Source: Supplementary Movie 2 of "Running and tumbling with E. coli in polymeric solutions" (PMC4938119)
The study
The authors track E. coli in water-like buffer and in polymer solutions, and ask how the viscosity and elasticity of the fluid affect run-and-tumble swimming.

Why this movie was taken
Tethering lets the state of the flagellar motor be seen directly. A sticky-flagellated mutant (strain MDG201) is attached to glass by its flagella, so the motor turns the cell body; counter-clockwise rotation corresponds to the run state and clockwise to the tumble state. The layout is a grid of small panels, apparently three sample cells (rows) in each of three fluids (columns): buffer, 1 mPa s; Newtonian PEG (polyethylene glycol) solution, 5 mPa s; viscoelastic CMC (carboxymethyl cellulose) solution, 5 mPa s. Cell bodies are dark on grey, with no fluorescent marker; the imaging mode for the tethered cells is not stated. Labels give playback at 25% speed and cells 2 µm long. There is no clock or scale bar, and the frame interval is not stated.

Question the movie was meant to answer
How do the rotation of tethered cells and the switching of its direction compare among the three fluids?

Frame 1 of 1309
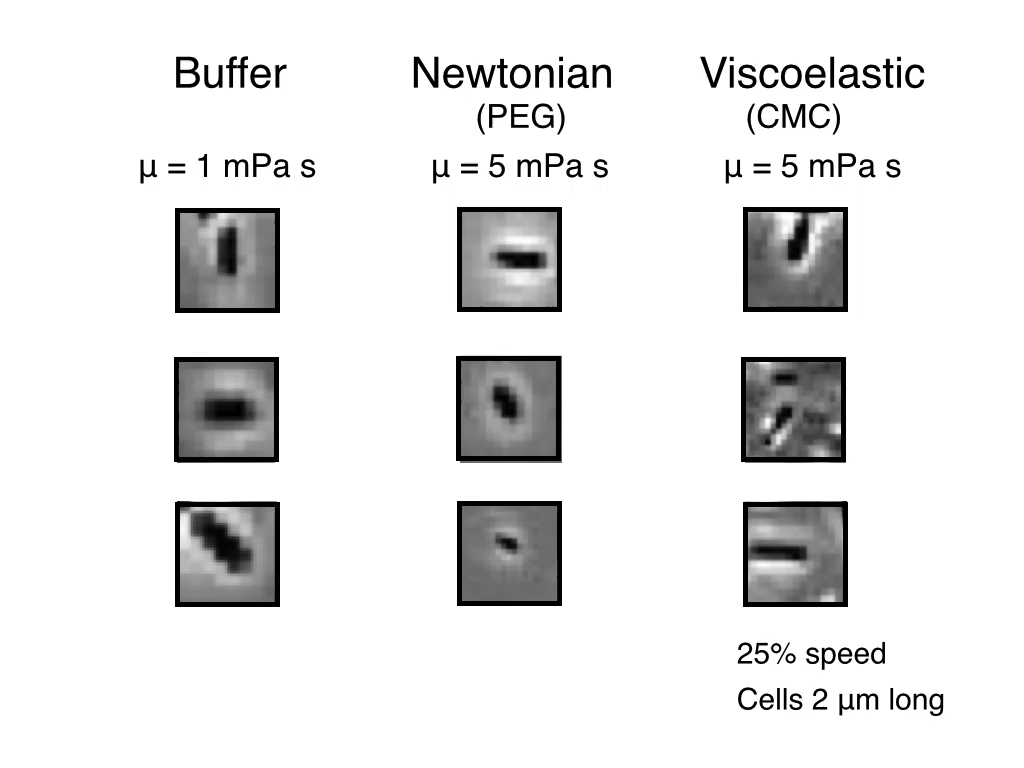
Each dark rod is an *E. coli* body fixed to glass by a sticky flagellum, so a motor that would normally spin its filament turns the cell instead. In *E. coli* generally, proton flow through MotA/MotB stators drives the rotor, and phosphorylated CheY binding to the rotor's switch complex promotes clockwise rotation. Here counter-clockwise turning reports the run state and clockwise the tumble state. Dragging a whole body is a heavy load, at which the motor is known to work near its maximum torque, so rotation should slow as viscous drag rises. Comparing buffer with PEG tests the effect of viscosity; comparing PEG with CMC, at matched nominal viscosity, tests what elasticity adds to speed and switching.

At this instant the nine bodies point in different directions, as expected for independently driven motors, but one frame reveals neither rotation nor its direction. The upper PEG cell and lower CMC cell lie to one side of their panels, perhaps because they are tethered near one end, though the pivots are not yet visible. The lower PEG cell looks short, possibly through tilt or a different panel magnification. The middle CMC panel holds a second dark body, possibly a neighbouring cell, which must be kept separate when judging rotation.

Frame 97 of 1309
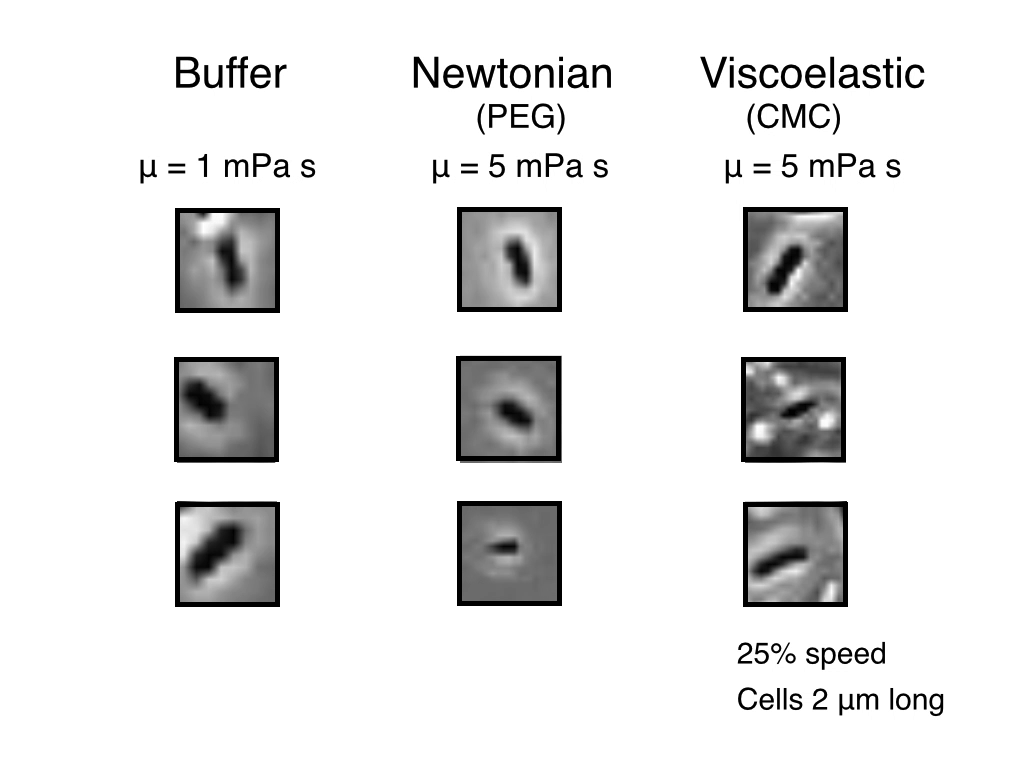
All nine motors turn their cells once the panels start, at about frames 37-49, so none of the three fluids stalls rotation. The stillness before that is shared by every cell and is a held frame, not motor pausing.

Two switches to clockwise (the tumble state) appear already. The upper CMC cell starts clockwise and stays so, sweeping about 2.5 turns around a point near its end. The lower buffer cell turns counter-clockwise, slows, goes about one turn clockwise at frames 67-79, and recovers. Passing through slow steps on the way makes a real reversal the simplest reading. The middle CMC cell also backs up by about 120° near frame 70. CheY-P at the rotor probably drives such switches, though nothing here reports it.

The other readable cells run counter-clockwise: upper buffer 3.5 turns, upper and middle PEG about 3.4, lower CMC 2.1, lower PEG 1.1. The middle buffer cell moves about a quarter-turn per sample, so its apparent clockwise sense could be a missed larger turn.

Several cells are tethered off-centre, which raises drag and could mask an effect of the fluid. The lower PEG cell shortens as it turns, so tilt explains its short start. The second body beside the middle CMC cell disappears, so it was not part of the rotor.

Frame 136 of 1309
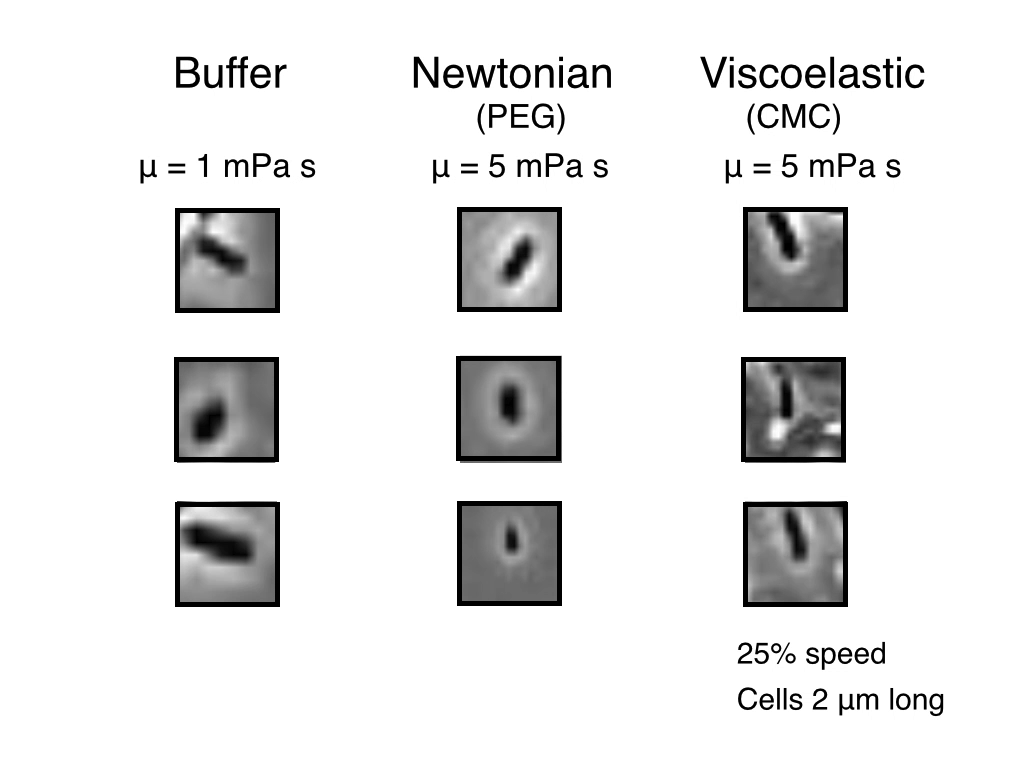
The upper CMC motor switches from clockwise to counter-clockwise near frame 103, swings back about 80° clockwise at 118-124, then resumes counter-clockwise. In buffer the upper motor does the opposite: it slows, turns clockwise about 1.4 turns between frames 115 and 136, and is slowing again at the end. These are run-to-tumble switches in single motors, most simply CheY-P binding and leaving the rotor.

The other readable motors hold the counter-clockwise (run) state. The lower PEG cell's free end passes through the quadrants for three-quarters of a turn, and the lower CMC cell's for one and three-quarter turns. The upper and middle PEG cells cover about two turns and the lower buffer cell nearly four. That CMC cell outpaces one PEG cell but not the other two, so this gives no elastic effect; body length, tether position and active stator number also set speed. All this assumes the display is not mirrored.

The middle CMC cell jumps about half a turn at frame 124 and then repeats its opening sequence, second body included. Its clip has restarted, so its reversals must not be counted again.

The middle buffer cell appears mostly clockwise, but its large steps leave direction uncertain.

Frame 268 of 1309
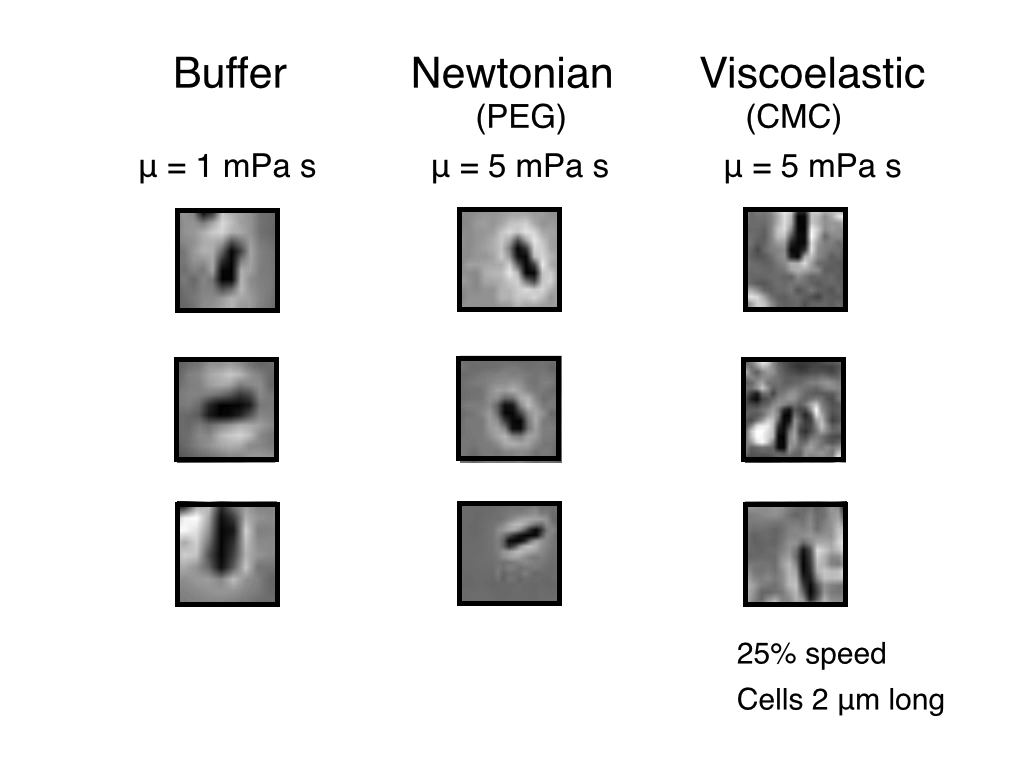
Both lower polymer motors switch to sustained clockwise (tumble) rotation near the end. The lower PEG cell runs counter-clockwise until frame 226, then its free end retraces the circle through about 1.2 clockwise turns by frame 268. The lower CMC cell reverses at about 229 and goes roughly 1.5 turns clockwise. Each passes through consecutive angles at close to its forward pace, which fits a motor whose switch has flipped and not a snag or recoil. Similar speeds in both directions suggest torque and drag stay near balance either way.

The upper CMC motor also makes about 1.1 clockwise turns at frames 196-220, runs counter-clockwise, and is turning back at the end. The upper PEG motor goes about one turn clockwise at 133-151; the middle PEG motor runs counter-clockwise for about 8.6 turns.

In buffer the upper motor backs up near frame 175 and turns clockwise again at 214-229. The lower one is clockwise at 154-172 and 220-238. Between these, its body looks bent and T-shaped, probably because another cell or particle overlaps it, so its angle cannot be trusted then.

The lower PEG body foreshortens in one part of the turn in either direction, suggesting rotation about a tilted axis.

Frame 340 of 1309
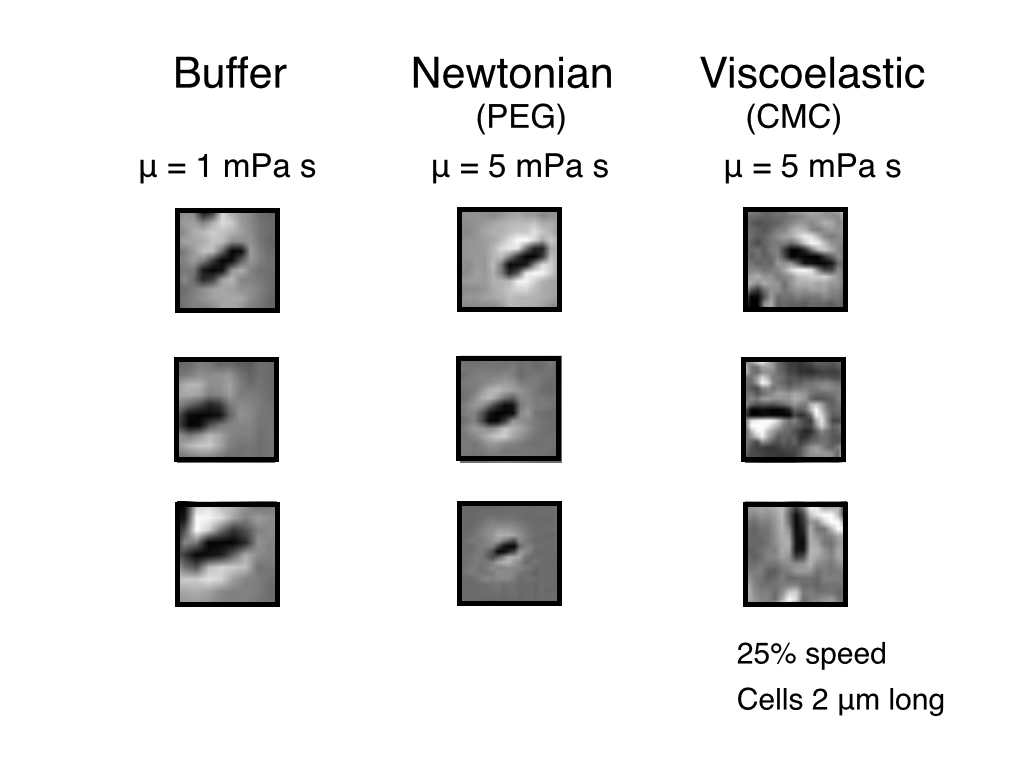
The upper CMC motor stays clockwise, the tumble state, for about 3.3 turns, from frame 268 to about 337, then returns to counter-clockwise. A clockwise bout this long is unusual in a run-biased motor; high CheY-P at this motor would explain it, but the movie does not report CheY-P.

The lower PEG and lower CMC motors end their own clockwise bouts within the first ten frames or so and run counter-clockwise again. Their net gains are about 1.5 and 2.5 turns. The PEG cell returns to its earlier pace, so the reversal cost it no lasting torque. It also slips back slightly at frame 313-316, too little to call a switch. The upper and middle PEG motors run counter-clockwise without a break, for about 4.3 and 4.7 turns.

In buffer, switches are short and closely spaced. The upper motor turns clockwise at 280-301 and 325-337, the lower one at 289-310. Each bout includes slow steps on entry or exit and then clockwise turning about as fast as the run, as a reversal should. The middle buffer cell still steps too far between samples for its direction to be sure.

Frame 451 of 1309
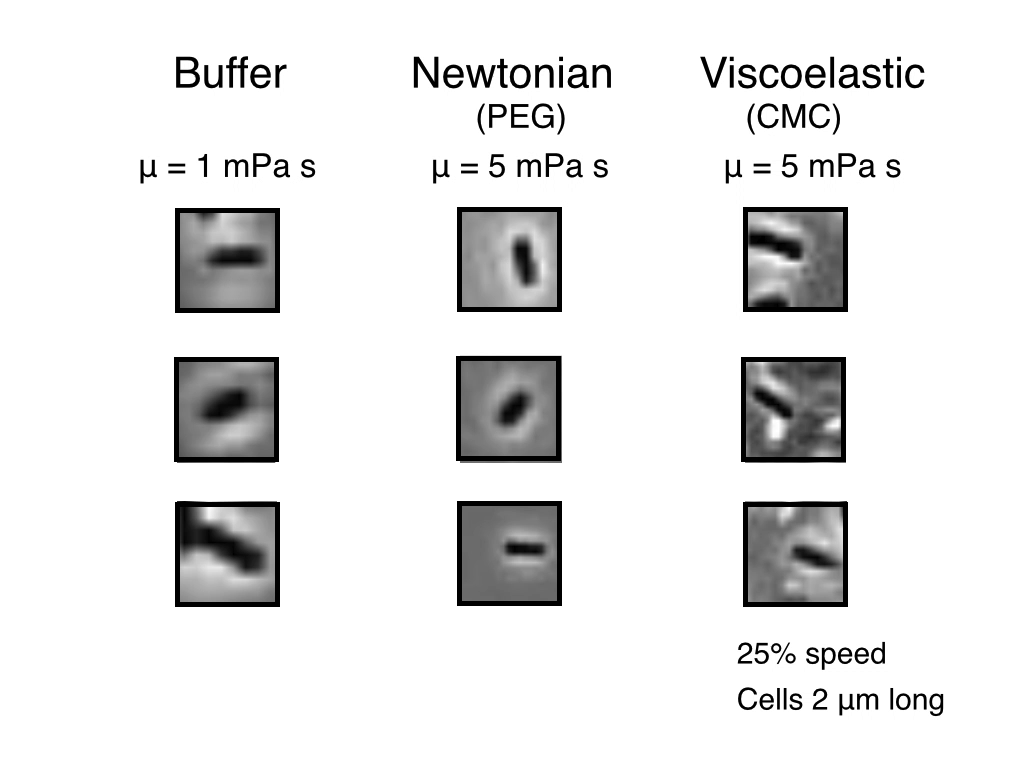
The readable polymer motors now run counter-clockwise throughout, while the buffer motors keep switching. The lower PEG cell covers about 2.4 turns in these 111 frames and the lower CMC cell about 4.7. The upper CMC cell covers 5.5, and the upper and middle PEG cells about 6.7 and 7.6. No clear reversal interrupts any of them.

In buffer, the upper motor turns clockwise at frames 355-376, for about 1.8 turns, and again near 427-439. The lower motor does so at 355-379, 403-418 and 433-445, slowing through zero on the way in or out. These look like real run-tumble switches, with clockwise bouts lasting about 12-25 frames.

The contrast fits viscosity lowering the switching rate. In *E. coli* generally, a sudden rise in viscous load makes motors rotate exclusively counter-clockwise until extra stators are recruited within minutes (PMC8440544). This stretch is short, though, and the polymer motors did switch earlier.

Speed in PEG spans about threefold between cells, so the lower CMC cell's twofold lead over the lower PEG cell is within the range set by tether geometry and stator number. The middle buffer cell's direction is still uncertain.

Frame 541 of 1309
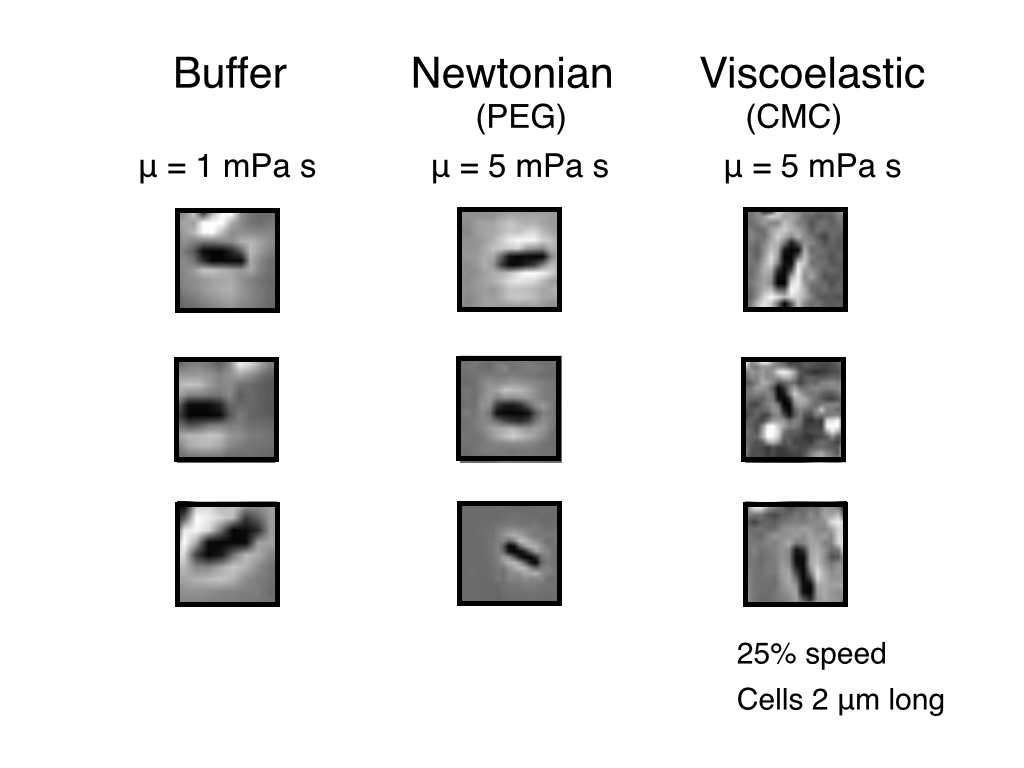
The upper CMC motor makes a brief switch: it runs counter-clockwise, slows near frame 514, swings back about 125° clockwise until 526, and runs on, for a net 3.3 turns. The return to its earlier pace within a few steps fits a short tumble state better than a lasting loss of torque.

The lower buffer motor shows a clearer tumble, about 1.5 clockwise turns at 508-526 between counter-clockwise runs. The upper buffer cell jumps near frame 489 and then repeats its opening sequence, neighbour included. Its clip has restarted, so the jump is not a reversal and later switches in that panel are replays.

The lower PEG and lower CMC motors hold uninterrupted runs, about 1.9 and 3.8 counter-clockwise turns in 90 frames. The PEG body shortens at the same part of each turn, as a tilted axis predicts. The upper and middle PEG motors also run steadily, about 5.2 and 5.8 turns. None of these four changes speed for long, so stator number and drag have probably stayed constant.

The middle CMC cell repeats its short clip, and the middle buffer cell's direction is uncertain.

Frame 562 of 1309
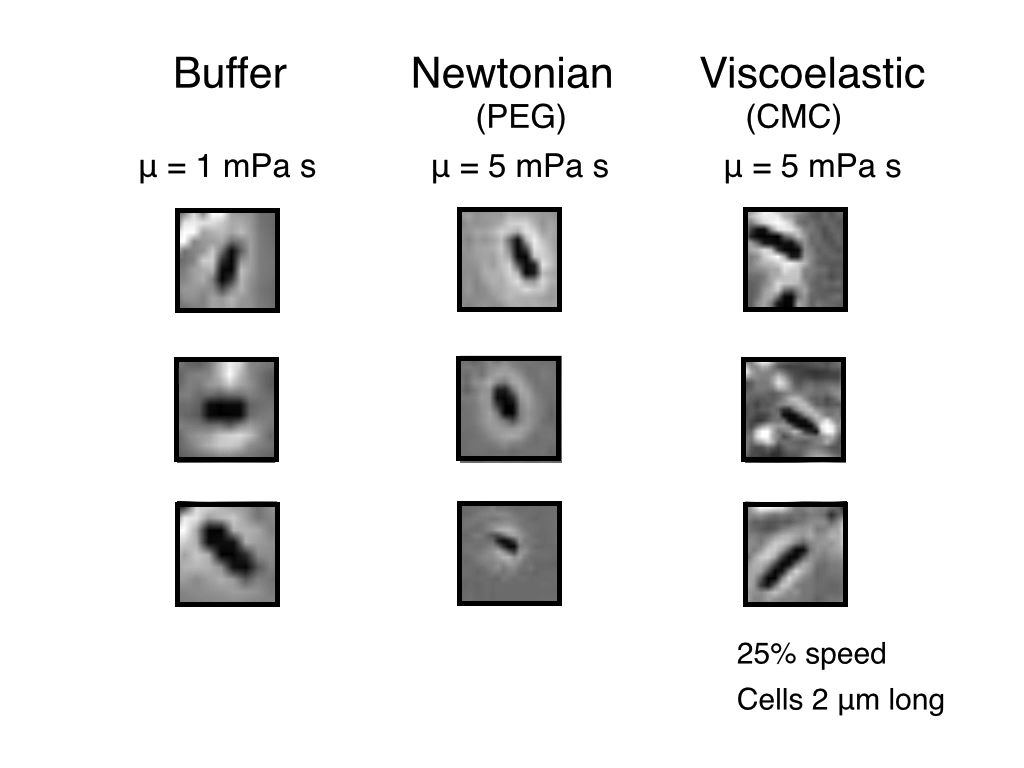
The upper CMC motor turns its cell counter-clockwise here, then hesitates. The free end sweeps about 260° in the first 14 frames, swings back some 25°, and returns to about the same place. That is a candidate brief switch to clockwise, possibly from CheY-P binding at the rotor, though a pause would look similar.

The middle CMC cell backs up and then turns counter-clockwise by about 240°. This is the same reversal that its short repeated clip has shown before, so it is not a new event.

The lower PEG cell (half a turn) and lower CMC cell (0.83 turn) advance counter-clockwise in short steps, holding their run states and paces. The upper and middle PEG cells cover about 1.3 turns counter-clockwise. Because they outpace the CMC cells, the lower pair's difference cannot be assigned to elasticity. The upper and lower buffer cells also run counter-clockwise, about 1.2 and 1.8 turns; the lower one is the fastest readable cell, as its lower viscosity would predict.

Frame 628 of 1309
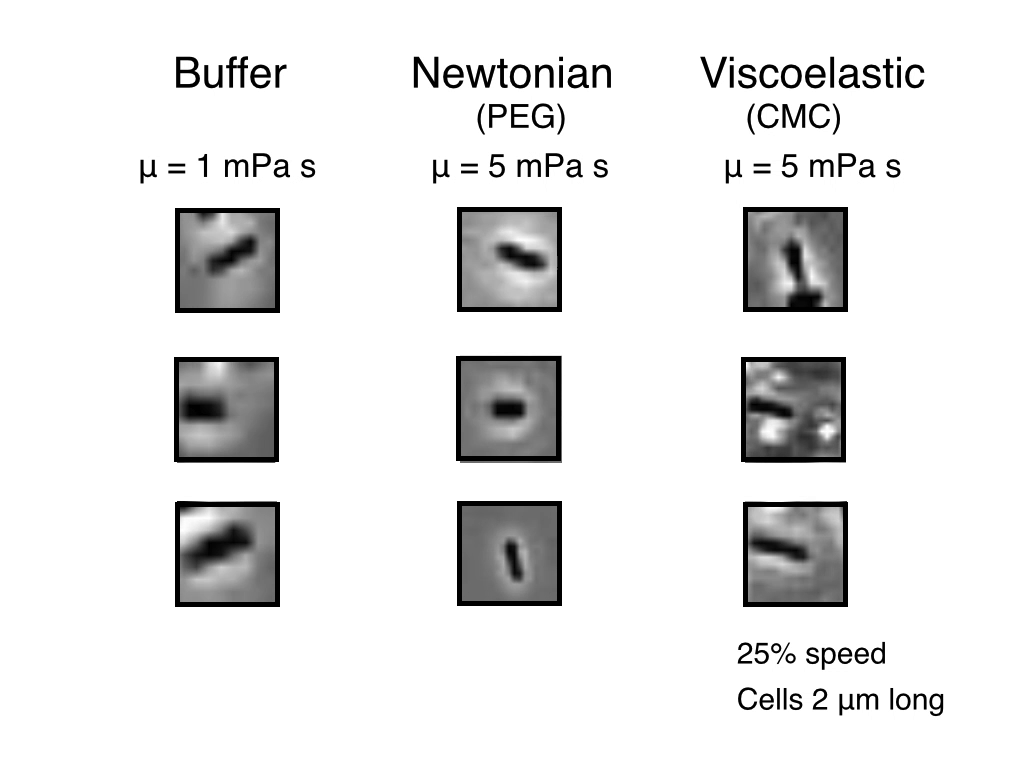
The middle PEG motor switches to clockwise, the tumble state, at about frame 616. Its free end, which had been advancing at about 0.067 turn per frame, reverses and goes back through more than three-quarters of a turn by frame 625, still moving clockwise at the end. A briefer irregularity near 586-592 may be a shorter reversal.

The lower buffer motor spends frames 577-604 clockwise, a longer bout than its earlier ones, and then runs again. The upper buffer cell also turns clockwise near 565-583, but this is a replay of its first clip.

The lower PEG motor holds its counter-clockwise run for about 1.35 turns in 66 frames, and the lower CMC motor for about 2.8. The body of the PEG cell is again shortest in the same part of the turn, so the tilted tether has not changed. Such constancy suggests that neither motor has gained or lost stators, since under heavy load each stator is known to add torque and speed.

The upper CMC motor runs counter-clockwise for about 3.4 turns even as a neighbouring cell moves close enough for its free end to meet it, so that contact does not stall it.

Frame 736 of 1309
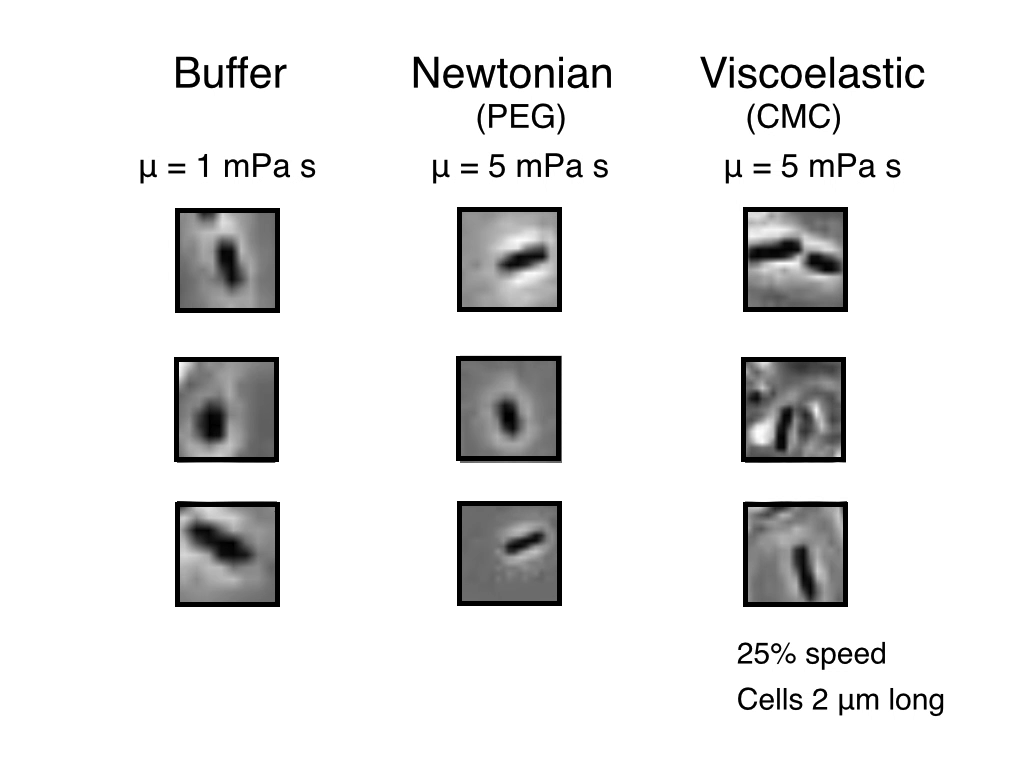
The lower CMC motor makes a full clockwise turn, the tumble state, at frames 673-700. Its free end goes back through every quadrant in steps of about 28-49°, then counter-clockwise rotation resumes at the usual pace. Continuous backward motion for a whole turn rules out mere slowing and makes recoil unlikely, so a switch at the rotor, probably CheY-P-driven, fits best.

The middle PEG motor stays clockwise until about frame 691, slows, and stands still at 706-715. It turns clockwise again briefly, then reverts to counter-clockwise near 727. Its standstill could be a motor pause or a temporary snag.

The upper CMC motor runs counter-clockwise except for about 210° clockwise at 709-721. A neighbouring cell, which has shifted from below the pivot to beside it, touches or nearly touches it then, so contact could have pushed it back as well as a switch.

The lower PEG motor remains counter-clockwise, with roughly 2.3 turns in 108 frames, and the upper PEG motor makes about 6.6. The lower buffer motor turns clockwise at 649-661 and runs counter-clockwise otherwise.

